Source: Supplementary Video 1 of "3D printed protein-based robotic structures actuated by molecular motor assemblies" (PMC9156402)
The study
The authors print micrometre-scale structures from bovine serum albumin (BSA) hydrogel by two-photon polymerization, coat them with a crosslinked network of actin filaments (biotin-neutravidin coupling), and add myosin II filaments with ATP. It is a cell-free system; actin and myosin come from rabbit skeletal muscle.

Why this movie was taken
It is part of the basic test on a simple shape, a ring of ten upright pillars. One field holds a 6 × 6 array of rings printed with different settings: laser power falls from 50 to 25 mW left to right, and scan speed rises from 5,000 to 30,000 µm/s top to bottom. These settings tune hydrogel stiffness; less laser exposure is expected to give softer pillars. The label "myosin(ATP)" marks the addition. Signal is magenta and blue; the hydrogel itself fluoresces and the actin can carry Alexa Fluor 647 phalloidin, but which colour shows which is not stated. Clock 0 to 627.9 s, 40 frames, about 16 s apart if evenly spaced. Scale bar 50 µm.

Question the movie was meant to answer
What, if anything, happens to the pillar rings after myosin and ATP are added, when, and does it differ with printing settings?

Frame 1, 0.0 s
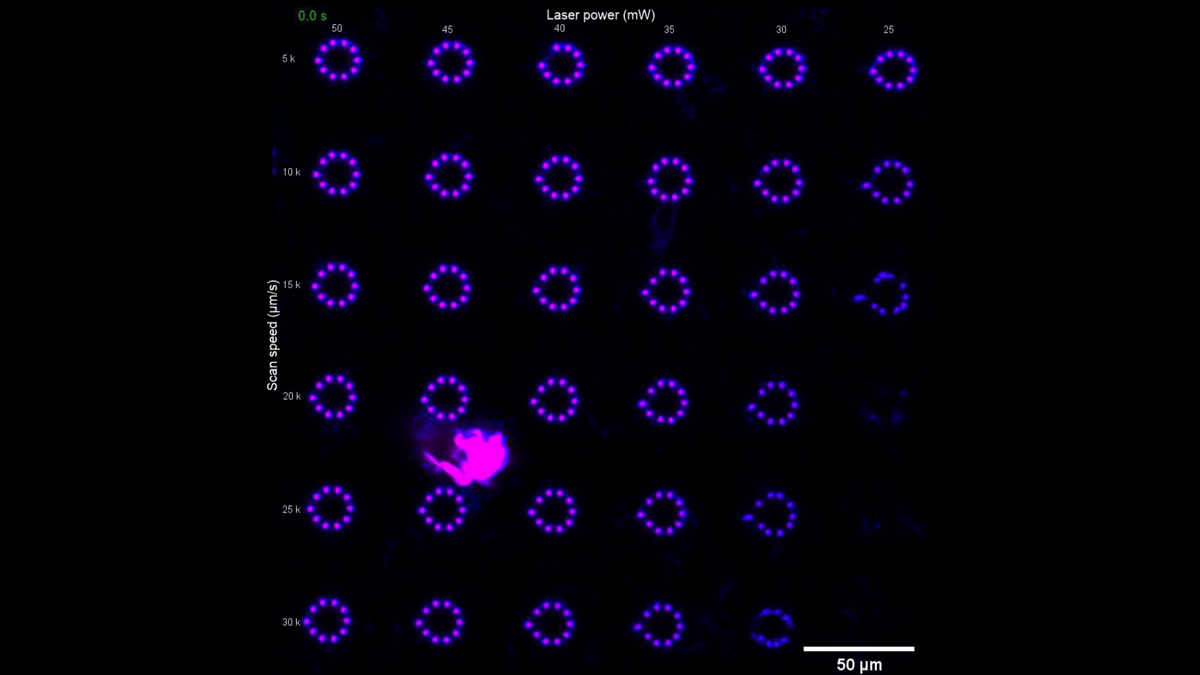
This cell-free system reduces contractile machinery to three parts: myosin II motors, an actin network and an elastic scaffold. Ten upright BSA-hydrogel pillars form each ring, and biotin-neutravidin links crosslink the actin filaments coating them. In reconstituted networks generally, bipolar myosin II filaments use ATP to slide actin filaments past one another, and crosslinks pass that force through the network as tension. Here the tension should pull the pillars together until their bending stiffness balances it. The array asks how much the outcome depends on that stiffness, since less laser exposure should give softer pillars.

The addition label is not yet showing, and the rings stand open, about 20 µm across, with separate pillars and no sign of inward pull. Exposure already matters: pillars dim toward low power and fast scanning, some 30 and 25 mW rings are distorted, and at 25 mW and 20,000 µm/s or faster almost nothing remains, probably because the protein crosslinked too poorly to stand. In many weaker rings one pillar leans or sits outward on the same side, so this asymmetry predates any visible contraction and probably comes from printing or handling. The intense clump between two 45 mW rings is probably aggregated protein, perhaps actin-rich, but the unassigned channels cannot settle that.

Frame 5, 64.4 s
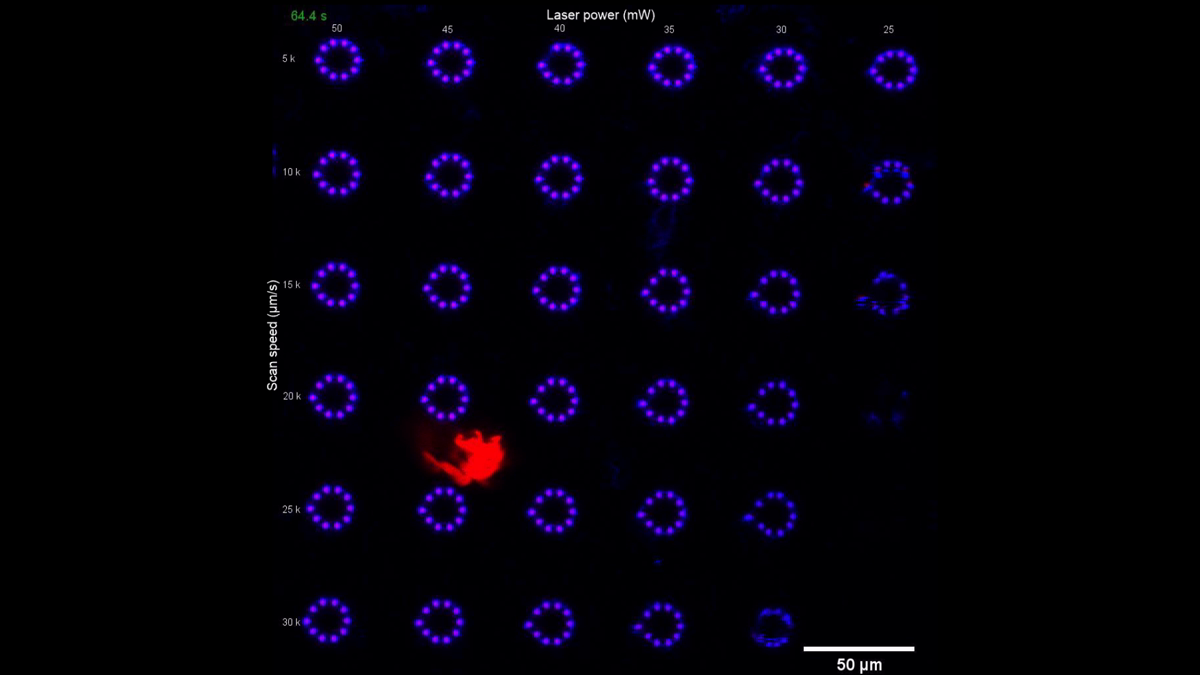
The actin-coated rings have not contracted: through 64 s the pillars keep their spacing and the weaker rings keep their original asymmetry. What changes, abruptly within the last 16 s, is probably the surrounding fluid. The clump between the 45 mW rings loses one of its two signals completely while the other keeps its outline. Bleaching or chemistry would hardly act so selectively, since neighbouring pillars retain both signals. If the channels are scanned one after the other, flow probably carried the loose clump away between the two scans.

The softest rings support this: at 25 mW (10,000 and 15,000 µm/s) and 30 mW (30,000 µm/s), pillars break into streaks, as if swaying during the scan, while stiffer pillars stay sharp. Pipetting in myosin and ATP could cause this, but no label marks it yet. One pillar signal drops by about a fifth at the second time point and then stays flat; a single step in stiff and soft pillars alike looks like a change in acquisition, not bleaching or loss of actin.

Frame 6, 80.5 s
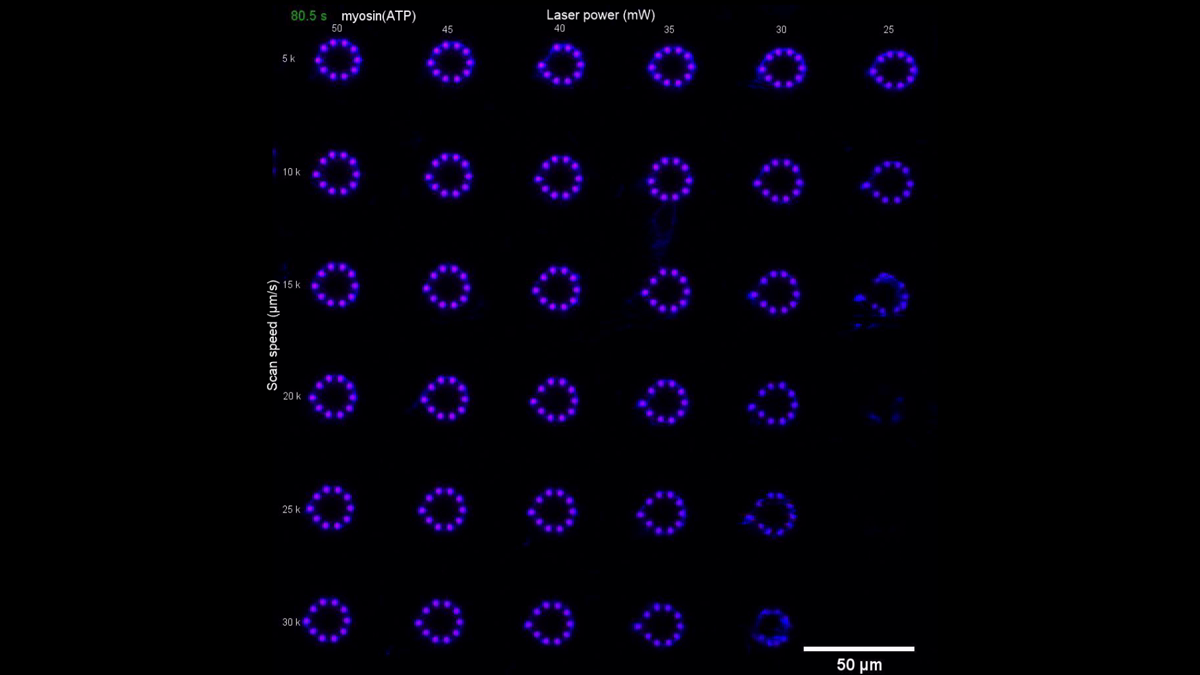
Myosin II and ATP are now marked as added, but the actin coats have not yet pulled the rings closed. Pillars printed at 35 mW and above keep their spacing. Either the motors have not yet reached and bound enough actin, or the tension is still too small to bend these pillars.

What acts now is probably the flow from the addition. The clump between the 45 mW rings has vanished in both channels, which supports the earlier idea that it was swept away. Faint strands appear beside several rings, such as 45 mW at 20,000 µm/s and 30 mW at 5,000 µm/s, mostly trailing to the same side; loosely held actin dragged by the fluid would explain this better than contraction.

The softest pillars show the load best. The 25 mW, 10,000 µm/s ring regains separate pillars, so its distortion was reversible, while 25 mW at 15,000 and 30 mW at 25,000 and 30,000 µm/s remain or become irregular. Motor force there cannot yet be separated from flow.

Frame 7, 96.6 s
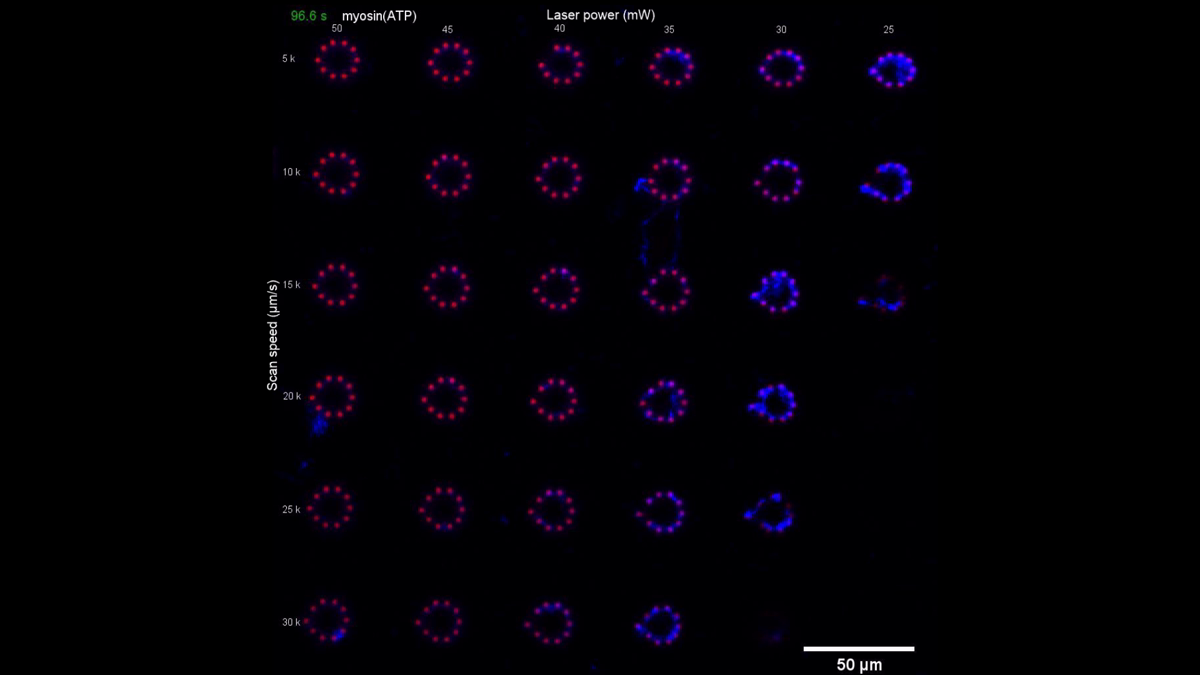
The actin coats reorganize and the softest pillars begin to bend, all within 16 s. Rings at 30 mW (15,000-25,000 µm/s), 35 mW (30,000 µm/s) and 25 mW (10,000 µm/s) lose about 0.5-0.8 µm of their roughly 17 µm diameter, well above earlier jitter. In the clearest, 30 mW at 15,000 and 20,000 µm/s, all pillars move inward with almost no common displacement, which points to tension within the ring rather than flow. Stiffer rings show no measurable narrowing.

One signal gathers into bright patches between and inside soft pillars, most clearly at 25 mW, 5,000 µm/s and 30 mW, 15,000-20,000 µm/s. It also marks the loose strands, so it is probably actin; the sharp dots are probably hydrogel. Its drop at 50-40 mW comes with blurring into halos, graded across the array, so a focus shift between scans explains it better than actin loss.

A loose hank below one 35 mW ring opens into thin strands reaching the next ring, through tension or flow. The weakest structures, 30 mW at 30,000 and 25 mW at 20,000 µm/s, nearly vanish, through collapse, detachment or defocus.

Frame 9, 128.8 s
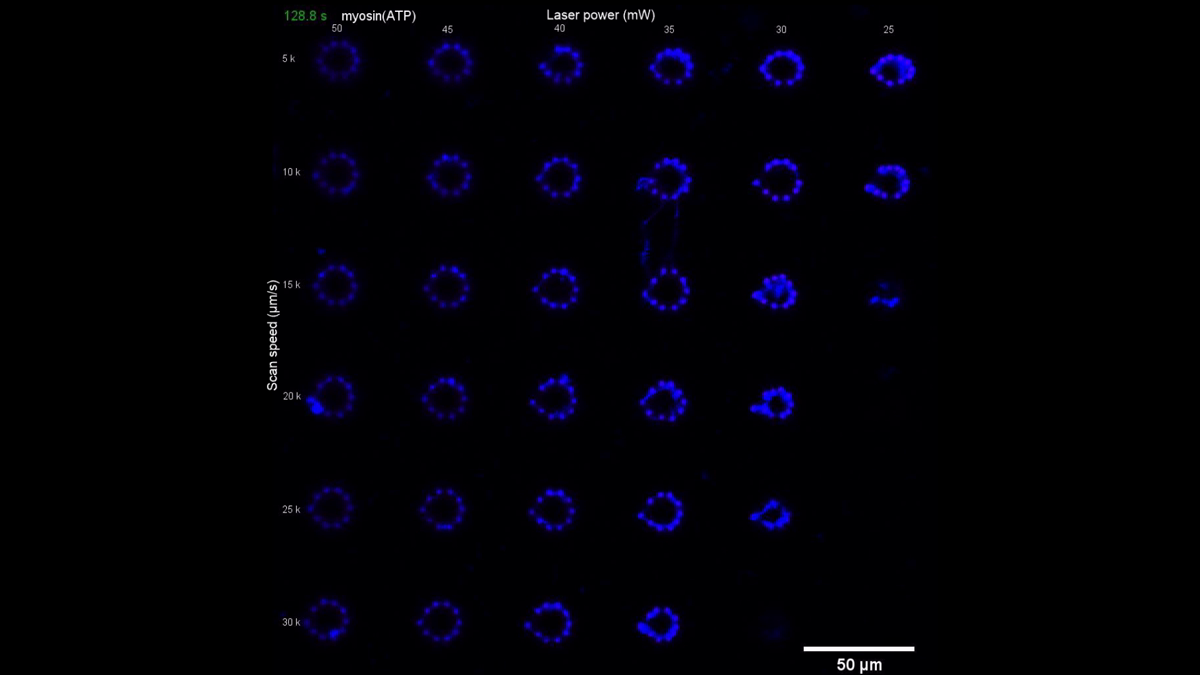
The actin-myosin coat now bends the soft pillars strongly inward. Over 32 s the 30 mW, 25,000 µm/s ring loses about a third of its original width and the 20,000 µm/s ring about a quarter; 30 mW at 15,000 and 35 mW at 30,000 µm/s lose between a tenth and a fifth. Their bright coats close in around smaller openings. At 35 mW, 25,000 µm/s narrowing is under a tenth, and at 40 mW and above any change is a few percent at most and hard to measure while the pillars are blurred. This grading is what similar motor tension would produce against different bending stiffness. Loss of printed material is unlikely, since these pillars stay bright while moving closer; lingering flow should sweep them sideways, not draw them together.

The stiff pillars blur, then partly regain their actin signal in place, as expected from a focus shift that is recovering. The hydrogel signal dims most in those same blurred rings and still shows separate pillars in the softer ones, so defocus, rather than loss of hydrogel, explains it too.

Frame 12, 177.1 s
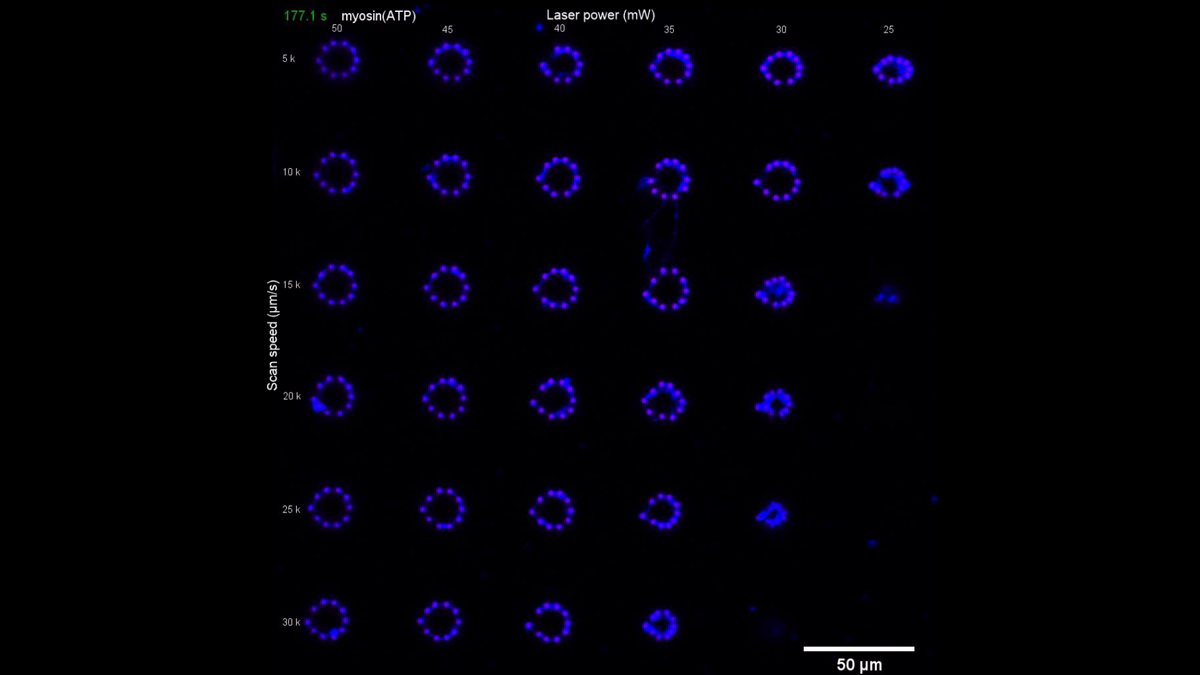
The actin-myosin coats keep shortening the rings, steadily and without a jump, and the bending is now graded across much of the array. At 30 mW, 25,000 µm/s the ring has lost almost half its original width, its outlying pillar drawn in toward the rest. The 30 mW, 20,000 and 35 mW, 30,000 µm/s rings have lost about a third, 30 mW at 15,000 µm/s about a quarter, and 35 mW at 25,000 µm/s nearly a fifth.

Even stiffer pillars yield where scanning was fastest: about 8% at 40 mW and 6% at 45 mW, both at 30,000 µm/s. The more heavily exposed rings change by only a few percent, although actin visibly spans gaps between their neighbours too. Coupling is therefore present there, so bending resistance probably limits these rings, although tension is not measured and actin coverage also varies.

The hydrogel signal is again a set of sharp dots in most rings as focus recovers. The 25 mW, 15,000 µm/s remnant fades, through loss or defocus.

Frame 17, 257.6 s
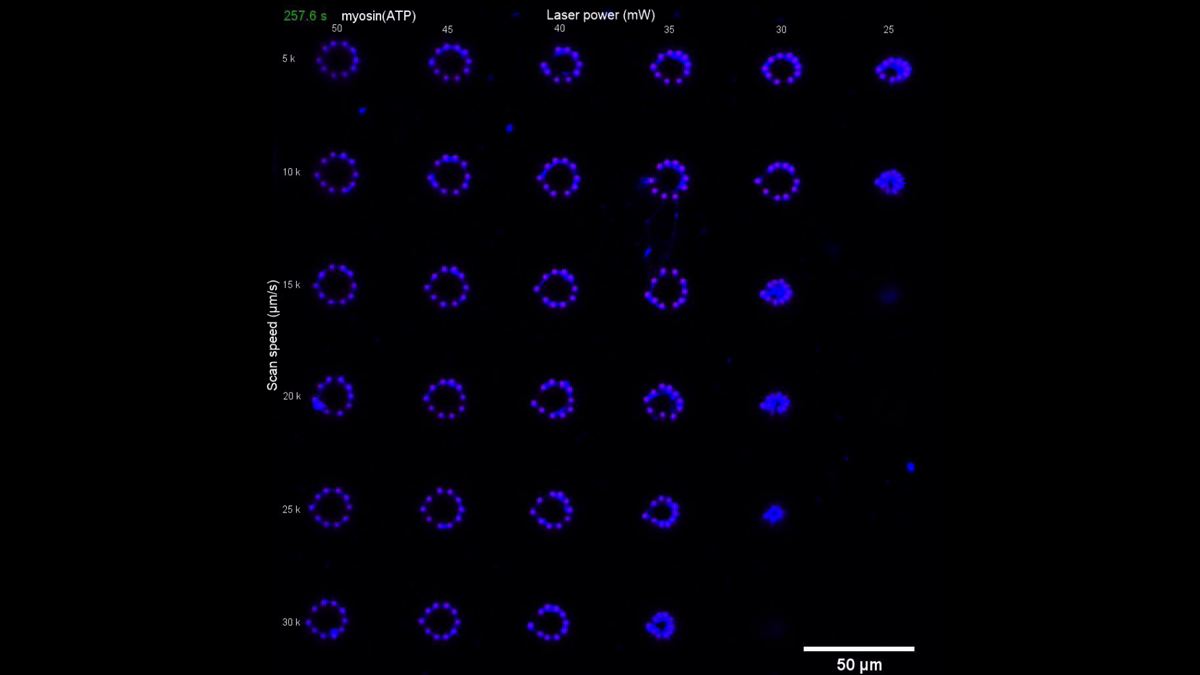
The actomyosin coats now carry the softest rings from bending to near-closure. At 30 mW, 25,000 µm/s the pillars lose their central opening by about 225 s and pack into a clump less than half the original ring width. The 25 mW, 10,000 µm/s ring narrows throughout but keeps an opening longer; it fills mostly in the last 30 s, ending near half its width. Pillars crowd in from all sides while actin fills the centre, so myosin is probably still shortening the network, and neighbours in contact may soon limit further travel.

The response is graded rather than all-or-none. The 30 mW rings at 15,000 and 20,000 µm/s have lost about 40-50% of their width, 35 mW at 30,000 and 25,000 µm/s about 43% and 30%, and 40 and 45 mW at 30,000 µm/s about 17% and 12%. Exposure alone does not order them: the 30 mW, 10,000 µm/s ring narrows by only about a tenth, less than its more exposed 5,000 µm/s neighbour. It shows little actin between its pillars, so actin supply probably matters alongside stiffness.

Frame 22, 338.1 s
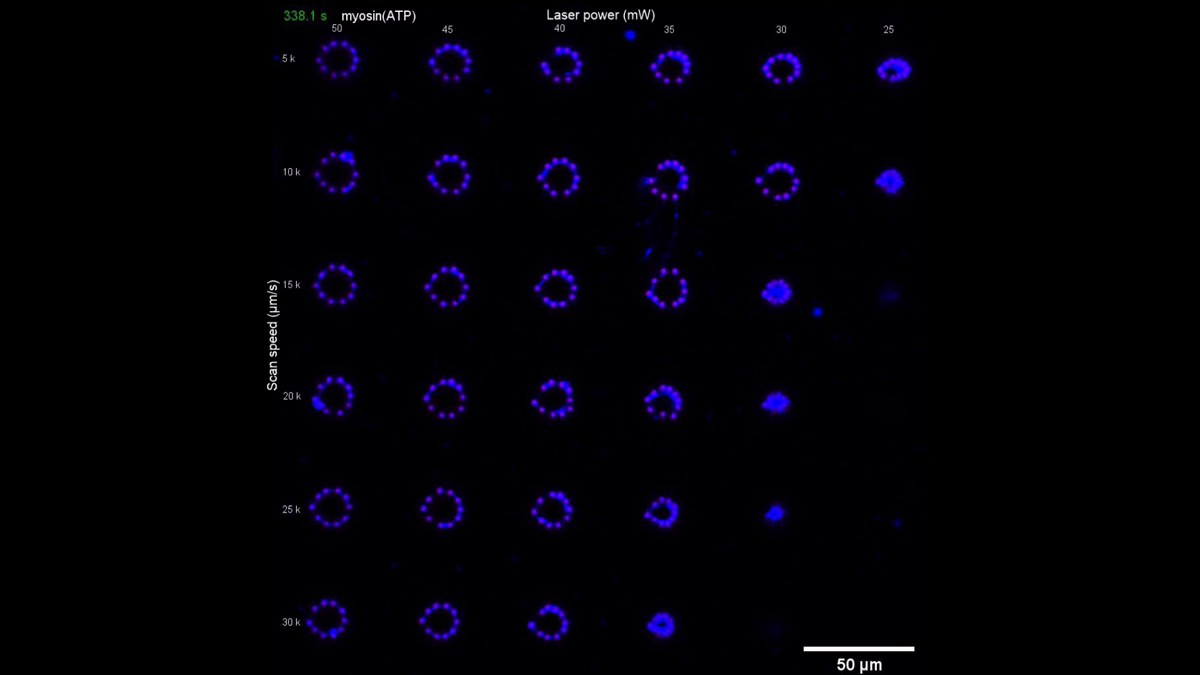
The actin-myosin coats in the softest rings are approaching a limit while stiffer rings are still closing. The 30 mW, 15,000 µm/s and 25 mW, 10,000 µm/s rings fill in by about 290 s and then hardly change. Packed pillars and condensed actin probably resist further shortening there, although tension may simply have balanced pillar elasticity. ATP depletion explains this less well, because other rings keep contracting: 35 mW at 30,000 µm/s narrows by another micrometre or so around its small opening, and 35 mW at 20,000 and 25,000 µm/s by about 0.9 µm.

Stiffer pillars yield too. Rings at 40 and 45 mW, 25,000-30,000 µm/s, lose another 0.5-0.6 µm in diameter over these 80 s, about ten times the measuring jitter, and the still-open 30 mW rings at 5,000 and 10,000 µm/s lose 0.5-0.7 µm.

Loose aggregates drift mostly in one direction, at up to about 0.3 µm/s, unlike the radial closure. One probably lodges on the 50 mW, 10,000 µm/s ring near 306 s, so the new bright patch there reflects capture, not contraction.

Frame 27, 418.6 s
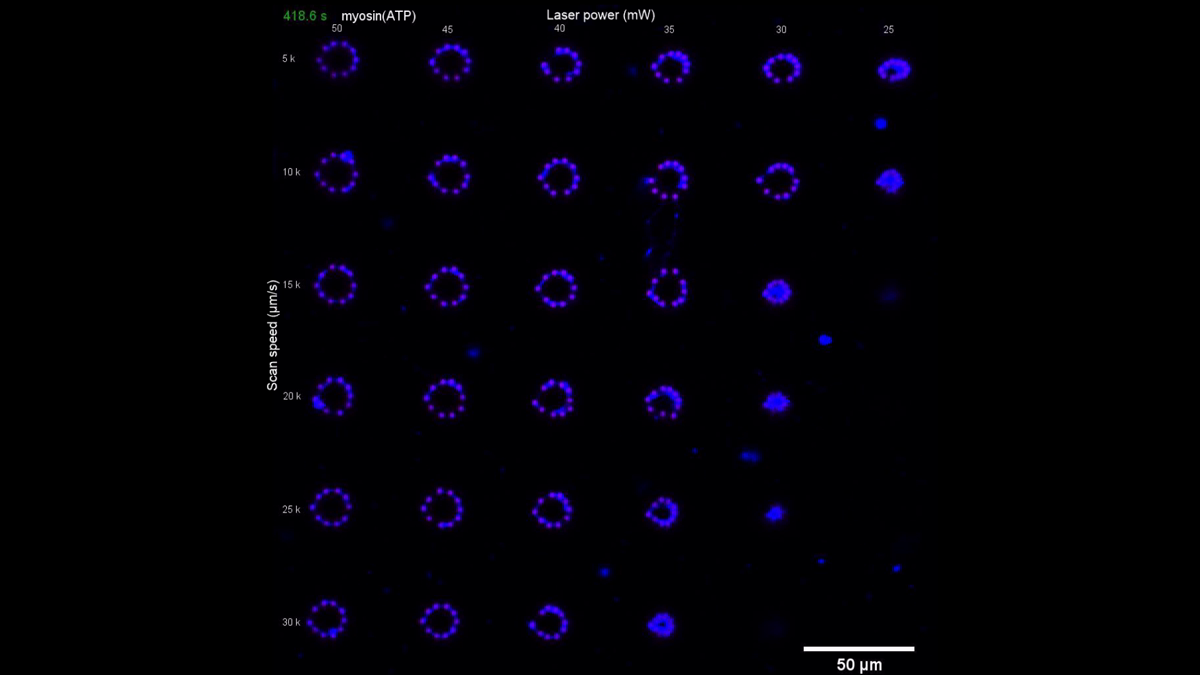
The filled rings now hold their shape while the open ones creep inward ever more slowly. The packed 30 mW, 15,000 µm/s and 25 mW, 10,000 µm/s rings neither tighten clearly nor reopen. In contrast, the 35 mW, 25,000 and 30,000 µm/s rings narrow by about 0.4-0.5 µm over these 80 s, 40 and 45 mW at 30,000 µm/s by about the same, and 30 mW at 10,000 µm/s by 0.4 µm, all several times the jitter.

Holding without recoil means something still opposes the bent pillars: active motor tension, or a network locked by crosslinks and packing. The continuing creep elsewhere suggests that some motors still work, since passive relaxation should let pillars spring outward. Skeletal myosin short of ATP generally binds actin tightly, in rigor, and could also hold a closure passively.

Loose aggregates keep drifting, up to about 0.35 µm/s, and a large one appears between two 30 mW rings near 386 s before dimming, probably by leaving focus. They carry the presumed actin signal but no visible hydrogel signal, so they are probably unanchored actomyosin clumps rather than broken pillars.

